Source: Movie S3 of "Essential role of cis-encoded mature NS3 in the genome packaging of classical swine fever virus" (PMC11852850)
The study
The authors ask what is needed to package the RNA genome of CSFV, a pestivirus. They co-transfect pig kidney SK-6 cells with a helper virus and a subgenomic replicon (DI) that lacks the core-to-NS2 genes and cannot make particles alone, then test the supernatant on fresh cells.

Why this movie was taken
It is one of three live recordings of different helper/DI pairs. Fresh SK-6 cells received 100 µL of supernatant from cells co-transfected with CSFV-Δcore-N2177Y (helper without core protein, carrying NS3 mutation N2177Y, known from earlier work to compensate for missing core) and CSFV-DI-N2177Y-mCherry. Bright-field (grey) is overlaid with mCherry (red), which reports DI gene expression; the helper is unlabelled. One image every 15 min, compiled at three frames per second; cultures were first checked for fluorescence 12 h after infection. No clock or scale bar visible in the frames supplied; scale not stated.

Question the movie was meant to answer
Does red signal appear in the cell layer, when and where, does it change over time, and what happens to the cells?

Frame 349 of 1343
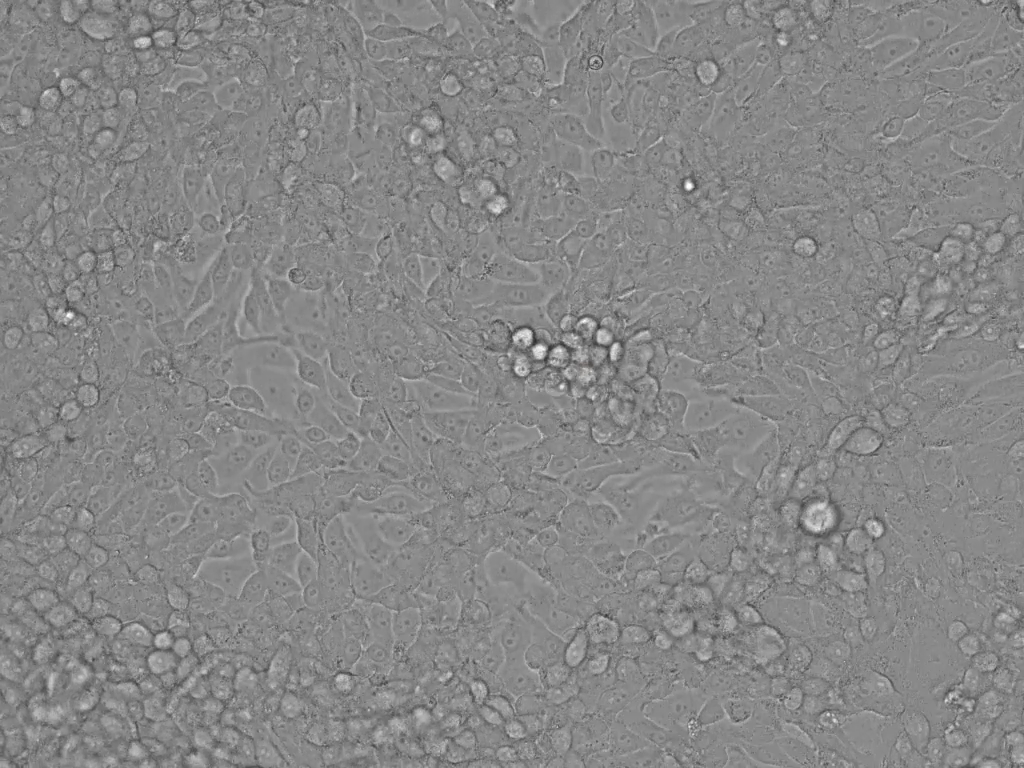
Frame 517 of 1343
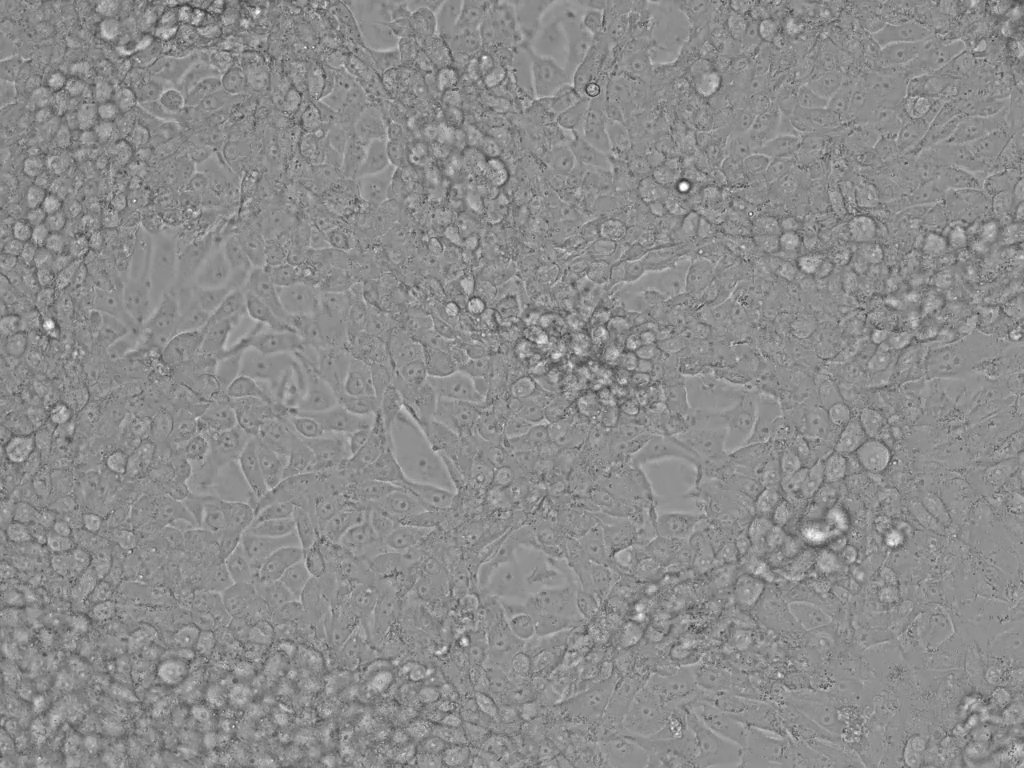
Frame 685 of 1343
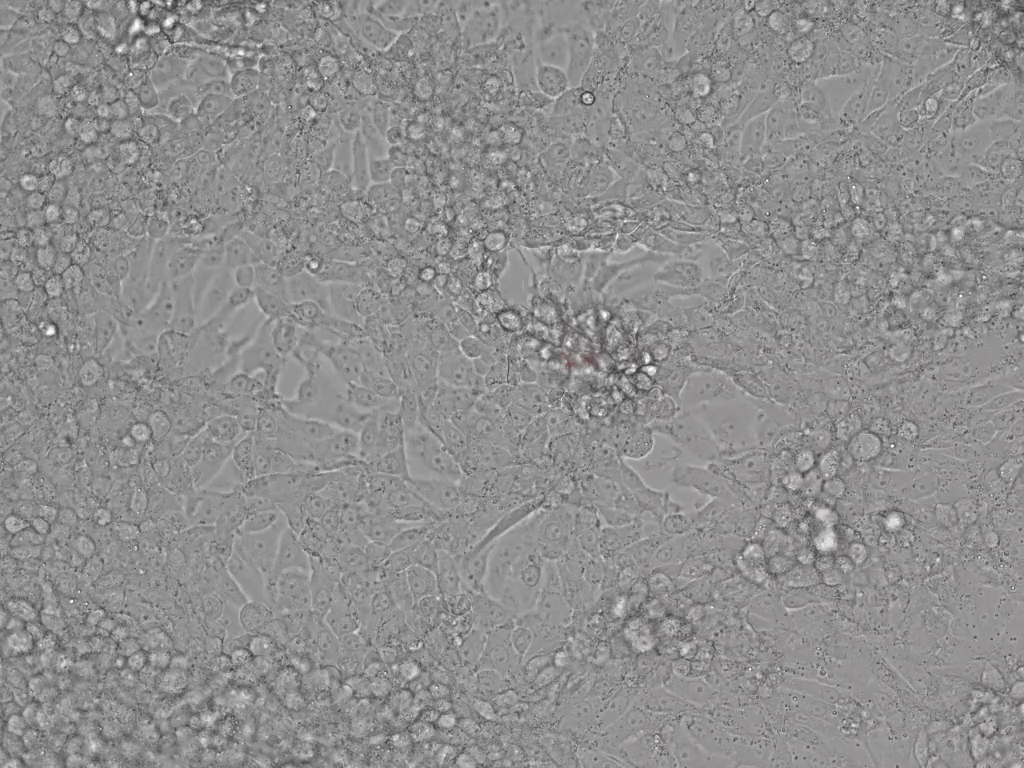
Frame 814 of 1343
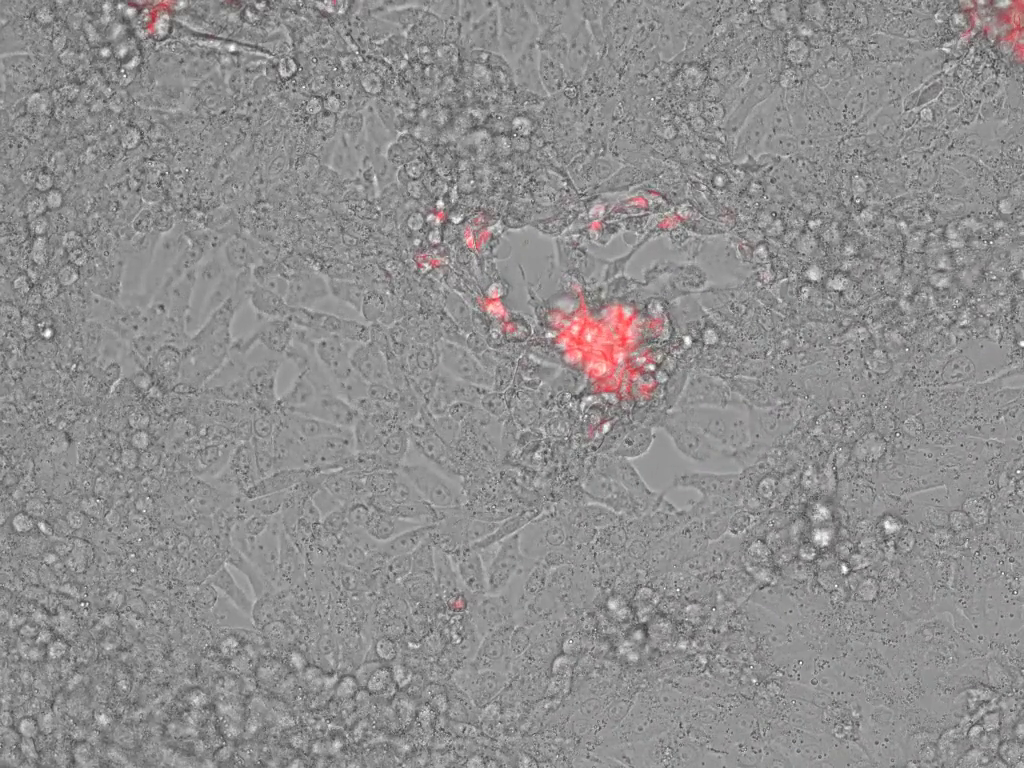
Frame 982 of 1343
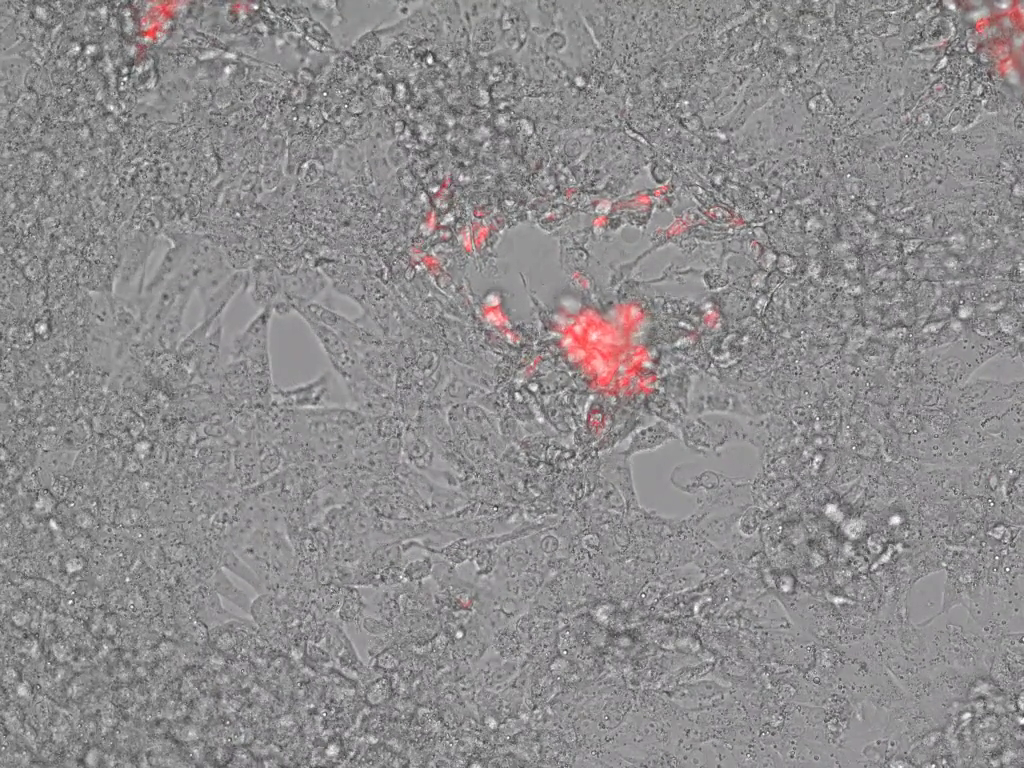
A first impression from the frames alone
DI expression stays near background for over a day, then rises at separated sites almost together. Frames show weak mCherry at the mound core by 614-690, a steep rise through 728-814, and separate positive sites first visible between about 767 and 805. From known biology, independent particle entry would give scattered start times. Near-synchrony suggests a second wave from one source, helper co-infection, or a culture-wide change that releases replicon translation. The cause is inference. A shared detection threshold could make the sites look more synchronous than they are.

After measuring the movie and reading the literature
Late virus-reporter signal appears at separated sites together
In one filmed field, after about a day and a half with almost no red signal, a clump of pig cells carrying a packaged defective swine-fever genome lights up and 14 of 15 other small sites, near and far, follow within about three hours of each other; the paper already reports the delay and the late spread but not this close timing, and the cause was not tested.

The timing is real in this one field; its cause was not tested. Fresh cells received a coreless helper, which is unlabelled, and a red-reporting defective genome (DI). For about the first 35 h of filming the field is nearly dark. A weak red cell, on and off from 13 to 30 h after infection, lies where the central mound later forms. The mound re-brightens from 43-45 h and its signal then doubles in about 0.9 h. About two hours after the mound crosses a common threshold, other sites start. Choosing sites over the rest of the movie, 14 of 15 cross it within 3.2 h (52.7-55.9 h), among them both upper corners and a lone cell 300 pixels away. The fifteenth, a tiny patch, appears at 80.7 h. Distance from the mound does not matter (rho 0.09, p=0.76).

Several points limit this. The sites make only about five separate places, two of them cut by the frame edge. At a higher threshold 12 of 15 fall in the window, and spread reaches 5.8 h at the highest threshold quoted. The red floor is clipped, and faint tint shifts occur, though stage and focus do not step.

The sister movies separate two claims. The late wave after a long-stable founder repeats with the same DI and wild-type helper. The tight timing does not: 6 of 11 sites there, and a day-long spread with unmutated DI. The bright but non-spreading founder in the sister movie shows that DI expression needs no late trigger; transmission is what comes late.

The simplest reading is a second round: the founder clump releases packaged DI late, perhaps once the slow helper shares its cells, and liquid medium carries particles near and far. That is inference, at about 60%. Against it, founder and mound are not continuously traced, few sites follow later, and corner clusters may belong to outside foci. Independent slow founders are the main rival, and the argument that independent entry must look scattered is weak because all cells were inoculated together.

The paper describes the weak founder, the gap, the rise at about 57 h and spread near and far from about 80 h, with essentially this explanation. Its figures are fixed time points, and Fig 6 already shows red cells at 48 h, so this field may not be typical. Most near and far sites precede the stated 80 h on the inferred clock. Delayed, patchy spread from founders is known for defective vesicular stomatitis particles. What is left is a timing detail from one field. Raw red-channel data, more fields and a labelled helper would settle it.

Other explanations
1. Several independent slow founders, in and outside the field, all inoculated together (about 20%). For: the upper-right corner starts as early as the nearest rim cells, no distance effect, and shared inoculation gives a common clock, so the first reader's claim that independent entry must look scattered is weak. Against: 14 of 15 sites within 3.2 h after ~53 h is tight; S1 primary onsets spread over hours; HSV-1 onsets vary by over 3 h in one early synchronised round.
2. Helper arrival or culture-wide change releases DI already in the cells (about 13%). For: the rise comes 2-5 h after the bright-field intensity peak, gaps open, no distance effect. Against: S2 founders express DI strongly without such a trigger; DI RNA expresses alone after transfection; S1 rises earlier and S2 later. Helper in the cells cannot be tested, being unlabelled.
3. Display or exposure change (about 4%). For: clipped floor, tint steps and small tint fluctuations during the rise. Against: no abrupt jump in clearly red area, unlabelled mounds stay grey, mound leads at every threshold.
4. Shared detection threshold alone (about 3%). Most sites go from redness 5 to 40 in 0.5-1.8 h, but the dimmest take 2.2-3.1 h; sub-floor growth cannot be excluded.

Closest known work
Nearest: PMC11852850 (source, opened): same movie; delay, late rise and near/far spread reported with the same kind of explanation. Left as new: only the close timing of 14 of 15 sites and its lack of distance dependence in one field. PMC4984635 (opened in part): VSV with defective particles; coinfected founders give delayed, slow or patchy plaques. Same: helper-defective pair, founder delay, discontinuous patches. Differs: interfering particles with a labelled virus, hours not days, no near-synchronous distant onset in passages read. PMC5600374 (opened in part): dual-colour VSV and defective-particle co-spread, delay rises with defective dose. PMC8310069 (opened in part): autonomous cytopathogenic mCherry CSFV, no helper needed, no per-site timing in passages read. PMC5671993 (opened in part): HSV-1 onset variability, a yardstick only. PMC11680174 (pestivirus superinfection exclusion, not opened): a lead only.

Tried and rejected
Tight synchrony as a shared feature of this DI: rejected, S2 gives 6 of 11 in the same window. A spreading front from the mound: no distance effect. First site selection (frames 820-870) favoured early sites; repeated over later windows, it adds three small sites, two at 55.9 h and one at 80.7 h. Patches first seen around frames 901-916 proved mostly to be growth next to existing sites; sites merging with earlier ones cannot be timed separately. Automatic seed count missed the obvious corner clusters, so it failed its positive control and was not used. S2 onsets at thresholds 3-5 were contaminated by debris and tint; one S2 site stays contaminated at threshold 10 (27.6 h) and is left out of the 11. A large far wave at 80 h was not seen in the frames viewed; new red pixels rise slightly at 76-80 h together with cell movement and defocus.

